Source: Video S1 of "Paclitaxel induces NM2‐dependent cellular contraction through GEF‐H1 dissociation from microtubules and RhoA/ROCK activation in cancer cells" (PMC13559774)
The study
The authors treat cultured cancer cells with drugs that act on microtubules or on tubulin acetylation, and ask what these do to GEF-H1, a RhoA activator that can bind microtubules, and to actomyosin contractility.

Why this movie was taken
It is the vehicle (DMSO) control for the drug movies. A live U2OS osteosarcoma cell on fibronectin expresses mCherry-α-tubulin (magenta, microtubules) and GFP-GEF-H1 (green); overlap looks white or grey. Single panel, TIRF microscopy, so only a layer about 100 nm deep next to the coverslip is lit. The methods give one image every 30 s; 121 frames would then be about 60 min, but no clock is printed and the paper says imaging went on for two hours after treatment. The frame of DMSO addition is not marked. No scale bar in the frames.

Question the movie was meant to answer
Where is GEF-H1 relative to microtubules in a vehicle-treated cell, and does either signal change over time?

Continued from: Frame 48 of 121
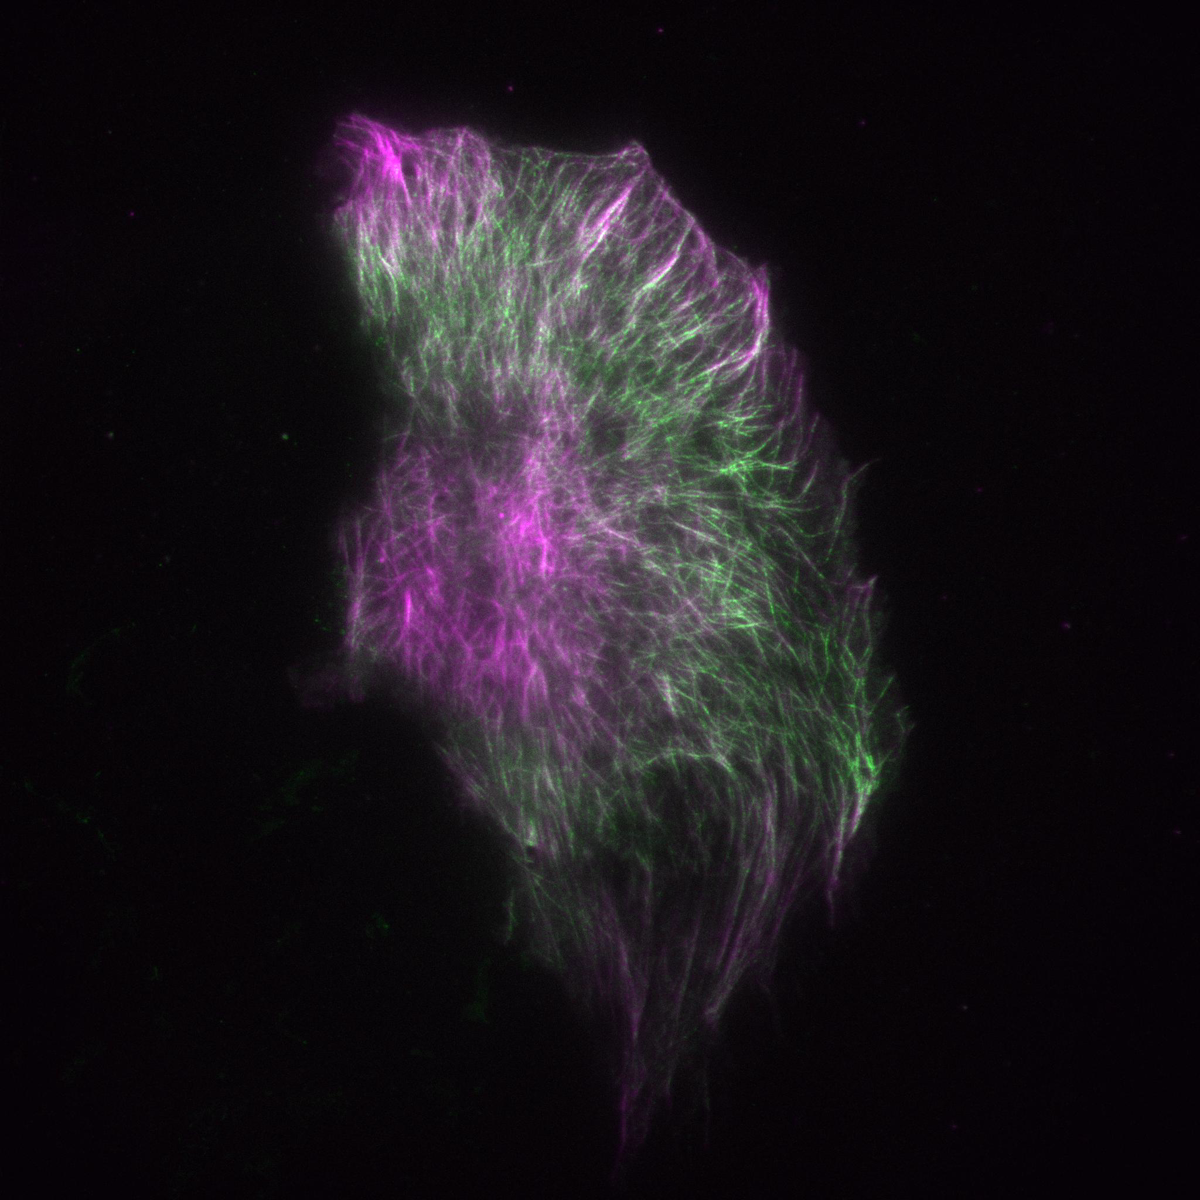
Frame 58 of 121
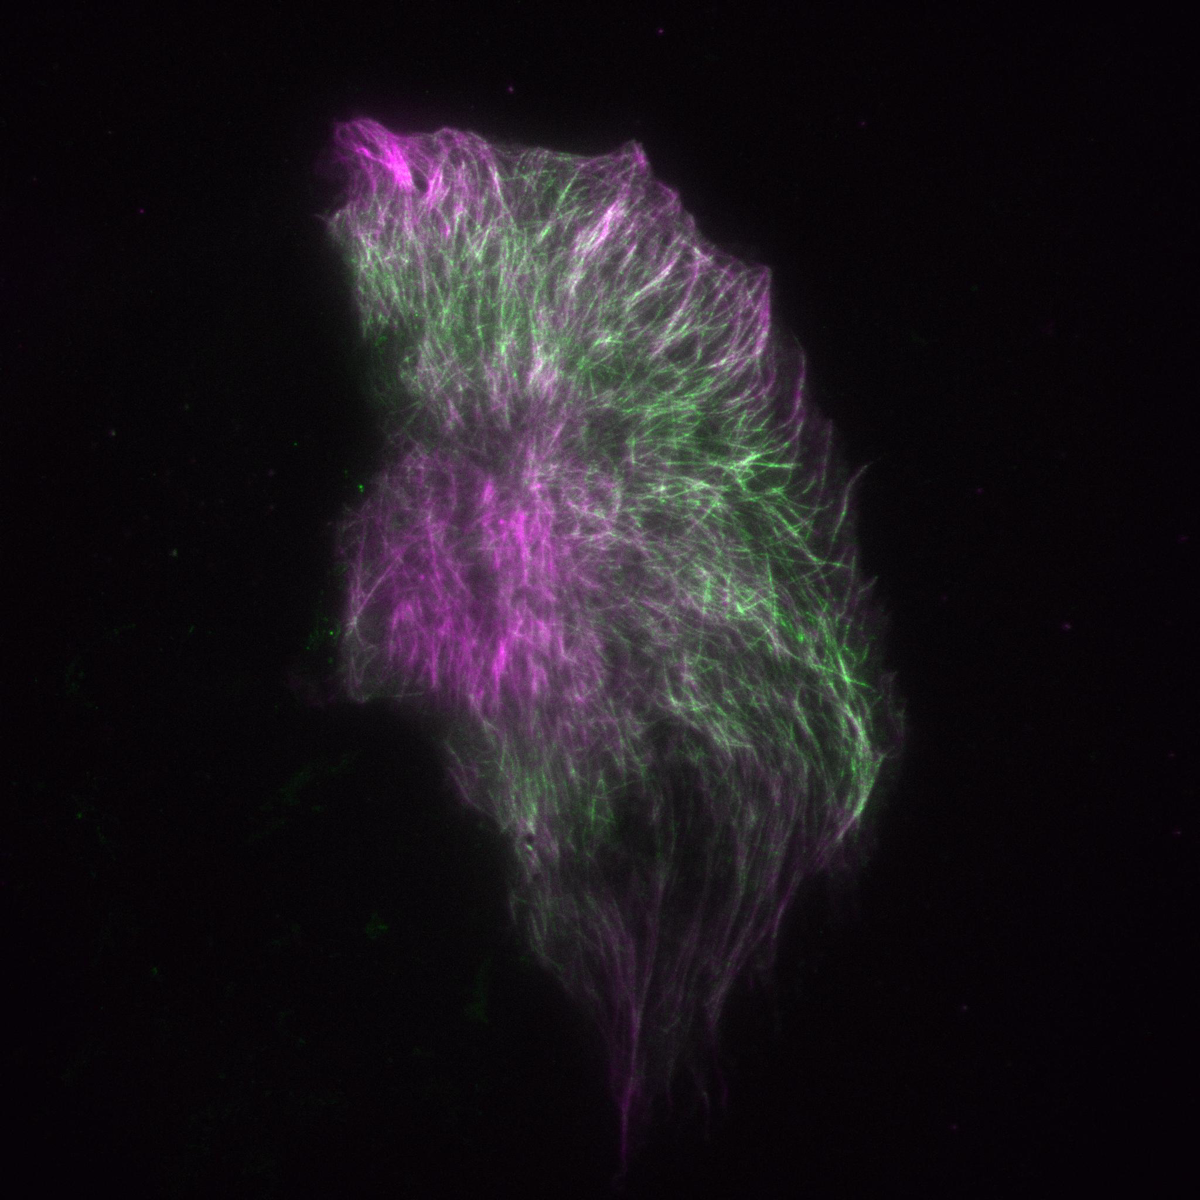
The vehicle-treated cell continues to hold GEF-H1 on its microtubules for about 5 more min, if the stated interval holds, even where those microtubules change direction. Along the lower part of the convex edge, GEF-H1-rich microtubules that had splayed outward now curve alongside the margin. Retrograde actin flow or buckling against the edge probably turned them, and their GEF-H1 may simply have ridden along, though exchange remains possible. Just inside the edge midway along that side, tubulin and GEF-H1 both rise by nearly a quarter, so coated microtubules have gathered there or settled into the TIRF layer, without taking up visibly more GEF-H1 each.

The hooked corner bundle loosens into finer filaments, while the uppermost corner's bundle compacts and stays GEF-H1-poor. Bundling is therefore local and reversible. The hub's focus spreads into roughly parallel streaks.

Microtubules withdraw from a small point below the GEF-H1-rich margin, the concave-side flap fades, and the tail's end narrows to a thread. These are local losses or retractions; the main corners hold, giving no sign of whole-cell contraction.

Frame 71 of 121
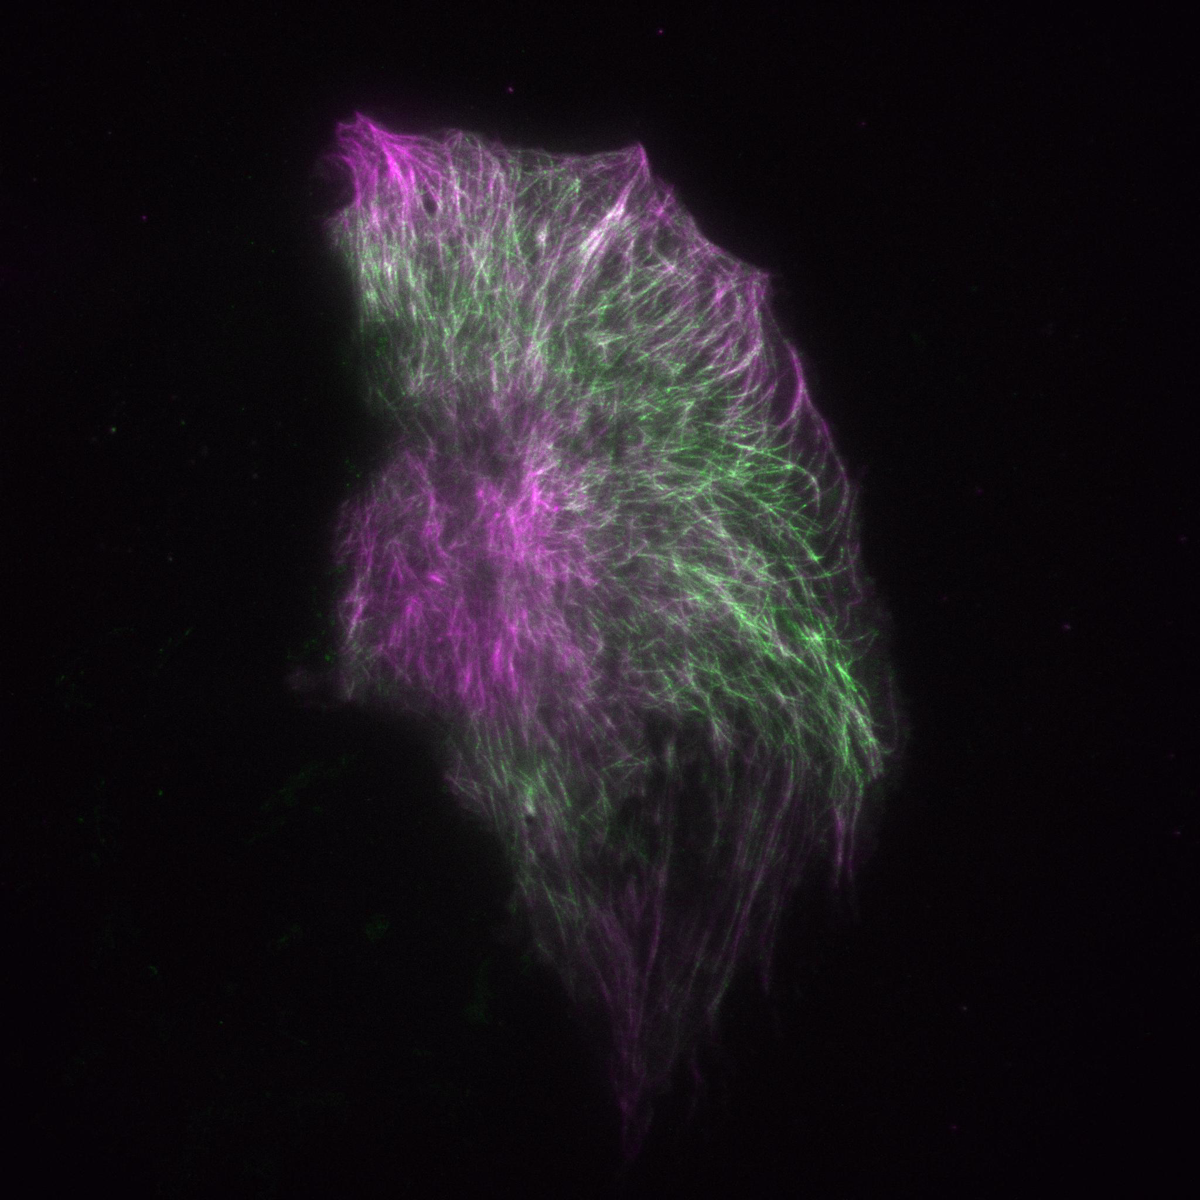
The vehicle-treated cell extends or sweeps microtubules into its convex margin over about 6.5 min, if the stated interval holds, without visibly losing its GEF-H1 store. Below the outer corner, sparse, partly outward-pointing filaments give way to tubulin-rich ones that curve along a smoother edge. These carry little GEF-H1, while the network just inside stays strongly coated. They may be freshly grown polymer that GEF-H1 has not yet bound, but their age cannot be read from these frames.

Further along that side, the edge-parallel GEF-H1 streaks rearrange into oblique ones running outward from the hub side, again favouring remodelling over steady loading. Microtubules re-enter the small point below them, so the earlier withdrawal was reversible.

The uppermost corner's compact bundle opens into a fan with a pointed tip, and filaments near the hub splay again from a brighter focus. Tubulin fades from the tail's end, a small local loss or retraction, but the main corners hold, giving no sign of whole-cell contraction.

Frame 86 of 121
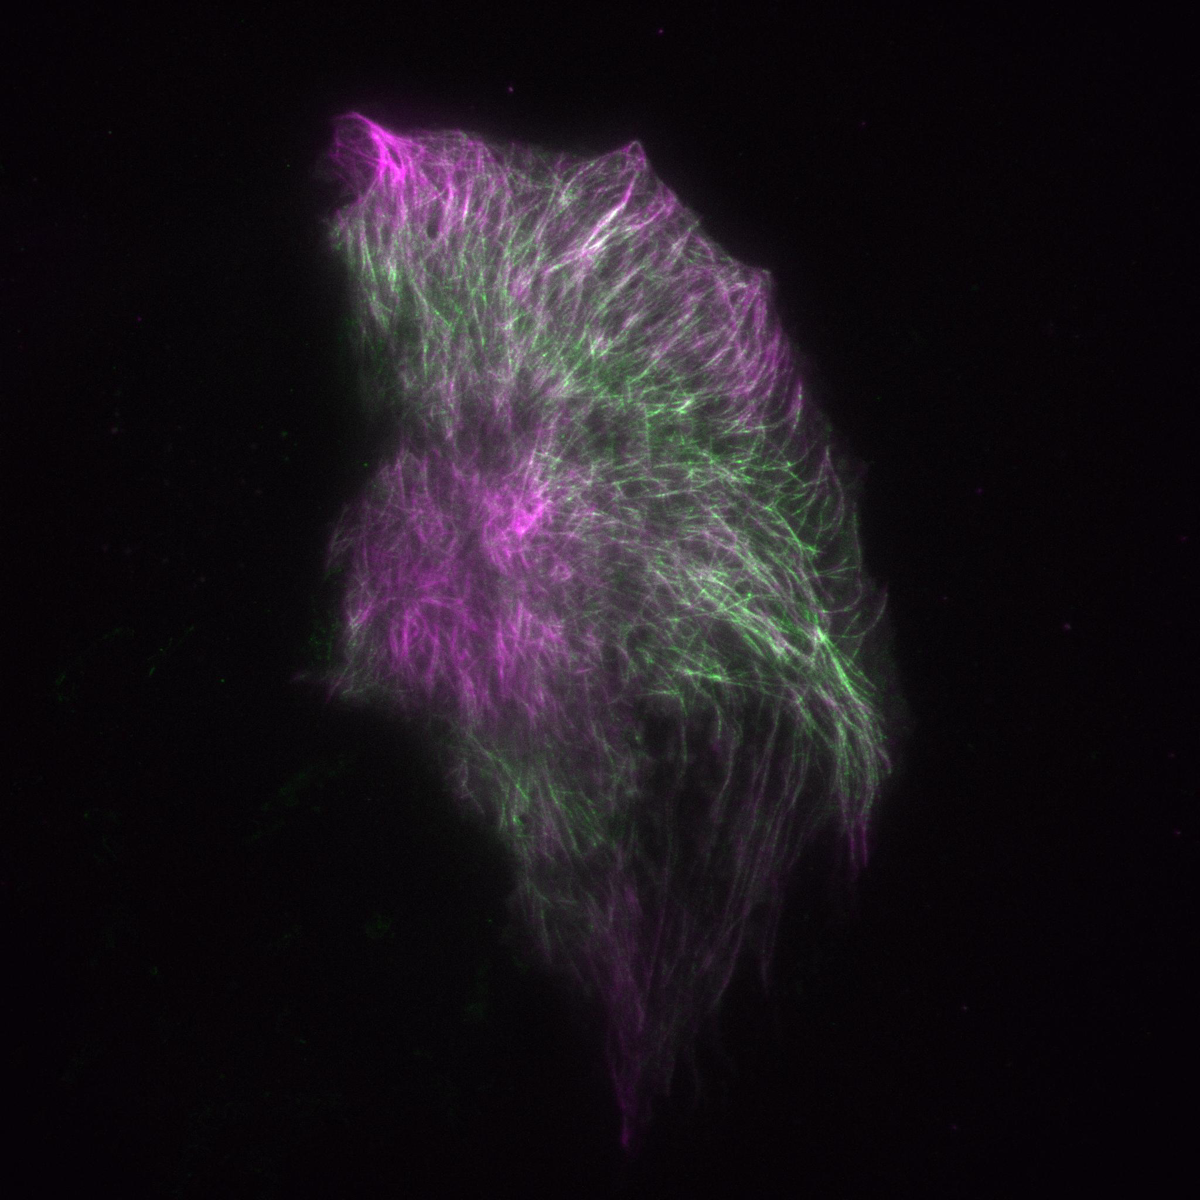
The vehicle-treated cell replaces the microtubules at its convex margin over about 7.5 min, if the stated interval holds, while keeping its GEF-H1 on the network inside. The tubulin-rich filaments that hugged the edge below the outer corner gradually give way to shorter, oblique and hooked ones. They have probably shrunk, or been bent and carried inward by actin flow. The new set near the corner is still GEF-H1-poor, so this edge array turned over without visibly building up a coat.

Further along that side, GEF-H1-rich filaments converge again into a bundle curving toward the small point. This looks like the earlier edge-parallel arrangement returning, which supports reversible remodelling.

The hub tightens around a bright focus after briefly sending a ray toward the convex edge, and the uppermost corner's fan compacts. Tubulin brightens again near the tail's tip, so some microtubules re-enter it, but the visible tail does not lengthen and both signals between it and the lower margin stay low. The tail is therefore not rebuilt. The main corners still hold, giving no sign of whole-cell contraction.

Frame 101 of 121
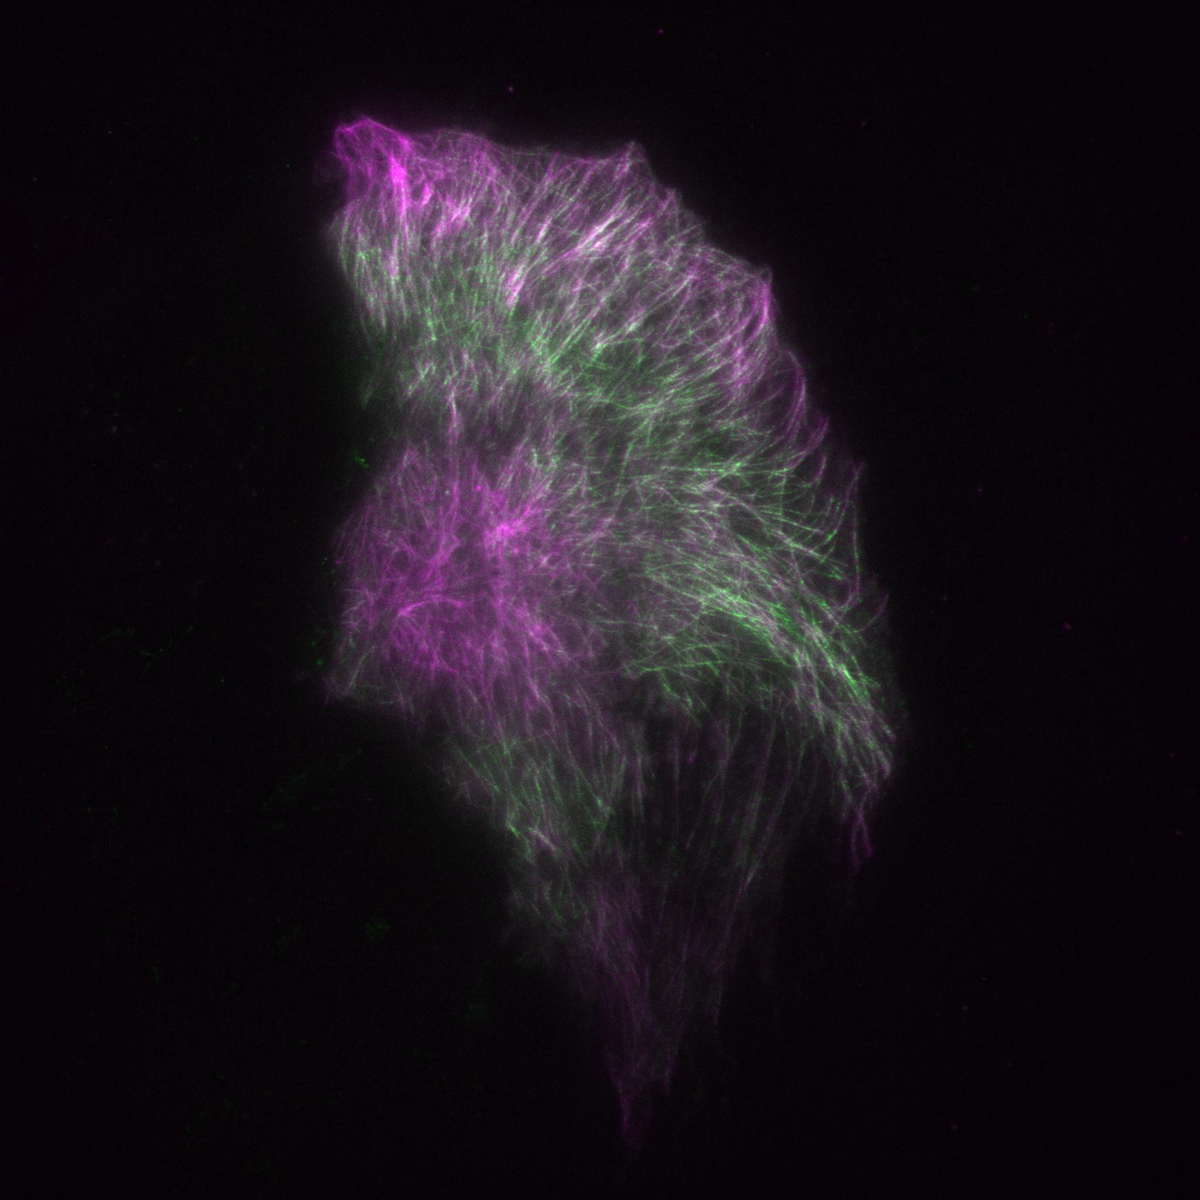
The vehicle-treated cell keeps its GEF-H1 on microtubules for about 7.5 more min, if the stated interval holds, while those at the convex margin return to an edge-following course. Below the outer corner, hooked filaments give way to tubulin-rich arcs along the edge. They have probably regrown or been bent against it, and they remain GEF-H1-poor. The same layout recurs without gaining a visible coat, which suggests a lasting regional difference, though slow loading on short-lived polymer could also explain it.

Further along, the GEF-H1-rich bundle loosens into a broader sheet. Spreading is not the whole story, because across the wider area around it GEF-H1 falls by about 9% and tubulin by about 7%, more than in the cell overall. The near-parallel fall fits loss of coated microtubules, or their lifting from the TIRF layer, better than GEF-H1 leaving intact ones.

Within the hub, filaments come to radiate from a second point nearer the concave side, while the original focus keeps its brightness. With two convergence points, neither alone locates the centrosome.

A small concave-side point retracts, and microtubules thin along the tail's outer side. The main corners hold, so these are local changes without sign of whole-cell contraction.

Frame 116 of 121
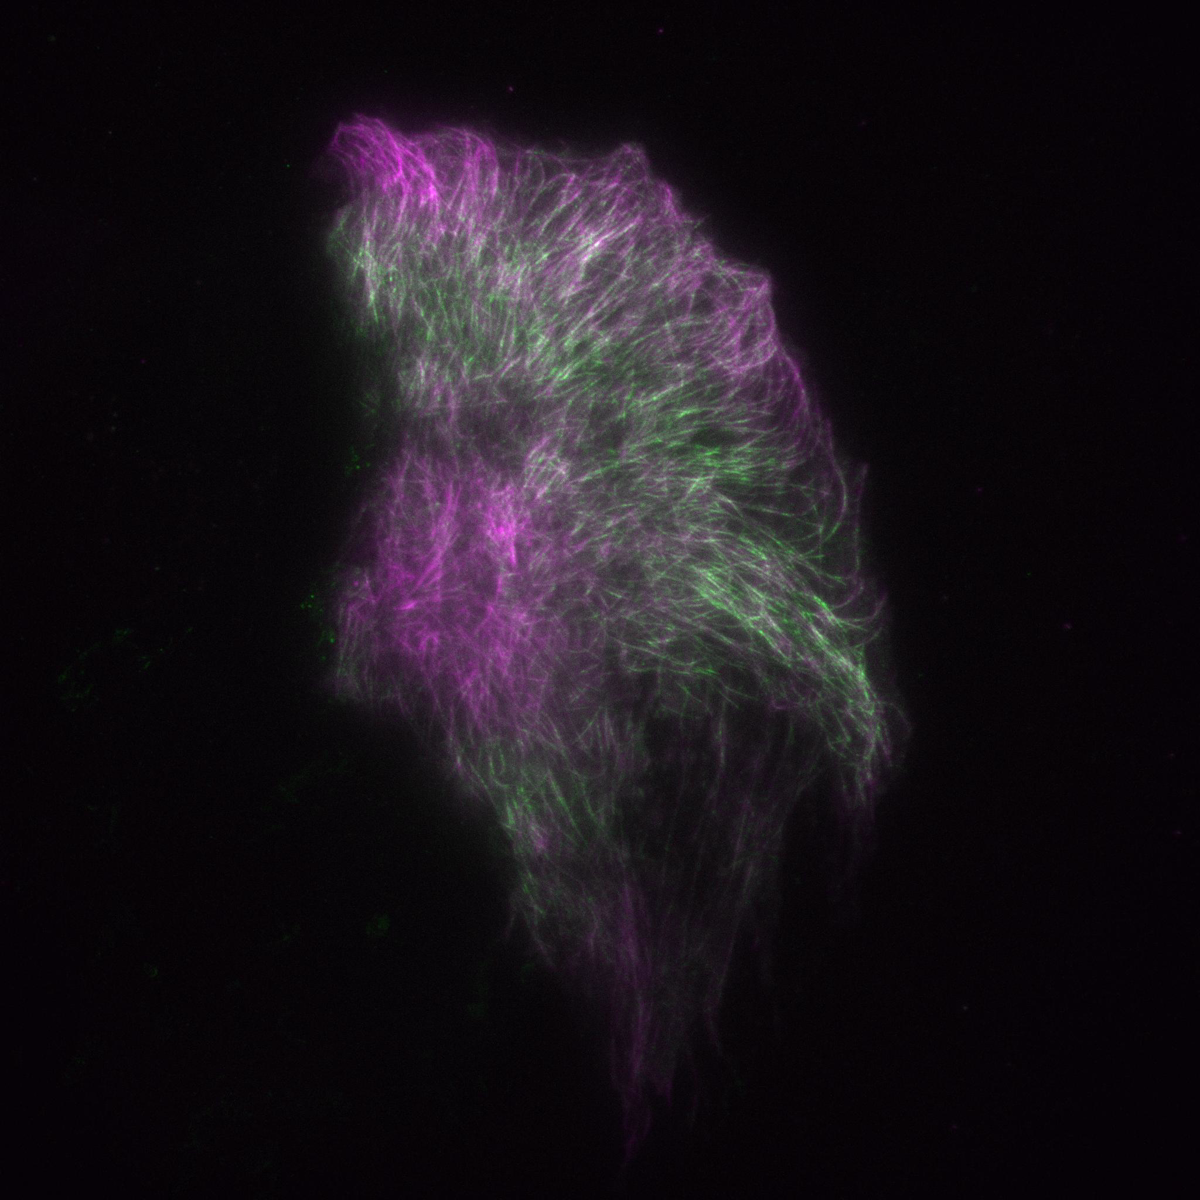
The vehicle-treated cell keeps its GEF-H1 on microtubules for about 7.5 more min, if the stated interval holds, while its margin keeps rearranging. Below the outer corner, the separate tubulin-rich arcs draw into a smoother line along the edge, and the corner's own bundle loosens into looping filaments. Both stay GEF-H1-poor. Just inside, GEF-H1-rich filaments run more directly outward, and some seem to bend along the margin with a weaker coat toward their outer ends. This fits GEF-H1 being sparse on newly grown distal segments, though crossing filaments could give the same impression.

At the hub, the second radiating point persists nearer the concave side, with a fan of filaments leading up from it, beside the original bright focus. Two lasting convergence points could be the centrosome and a separate organising site, or simply places where microtubules dip into the TIRF layer.

Most of the long, straight microtubules joining the lower margin to the tail disappear from view, and both signals at the lower margin fall by about a fifth. Microtubules also withdraw from the small point beside them, as they did earlier and reversibly. The main corners hold, so there is still no sign of whole-cell contraction.

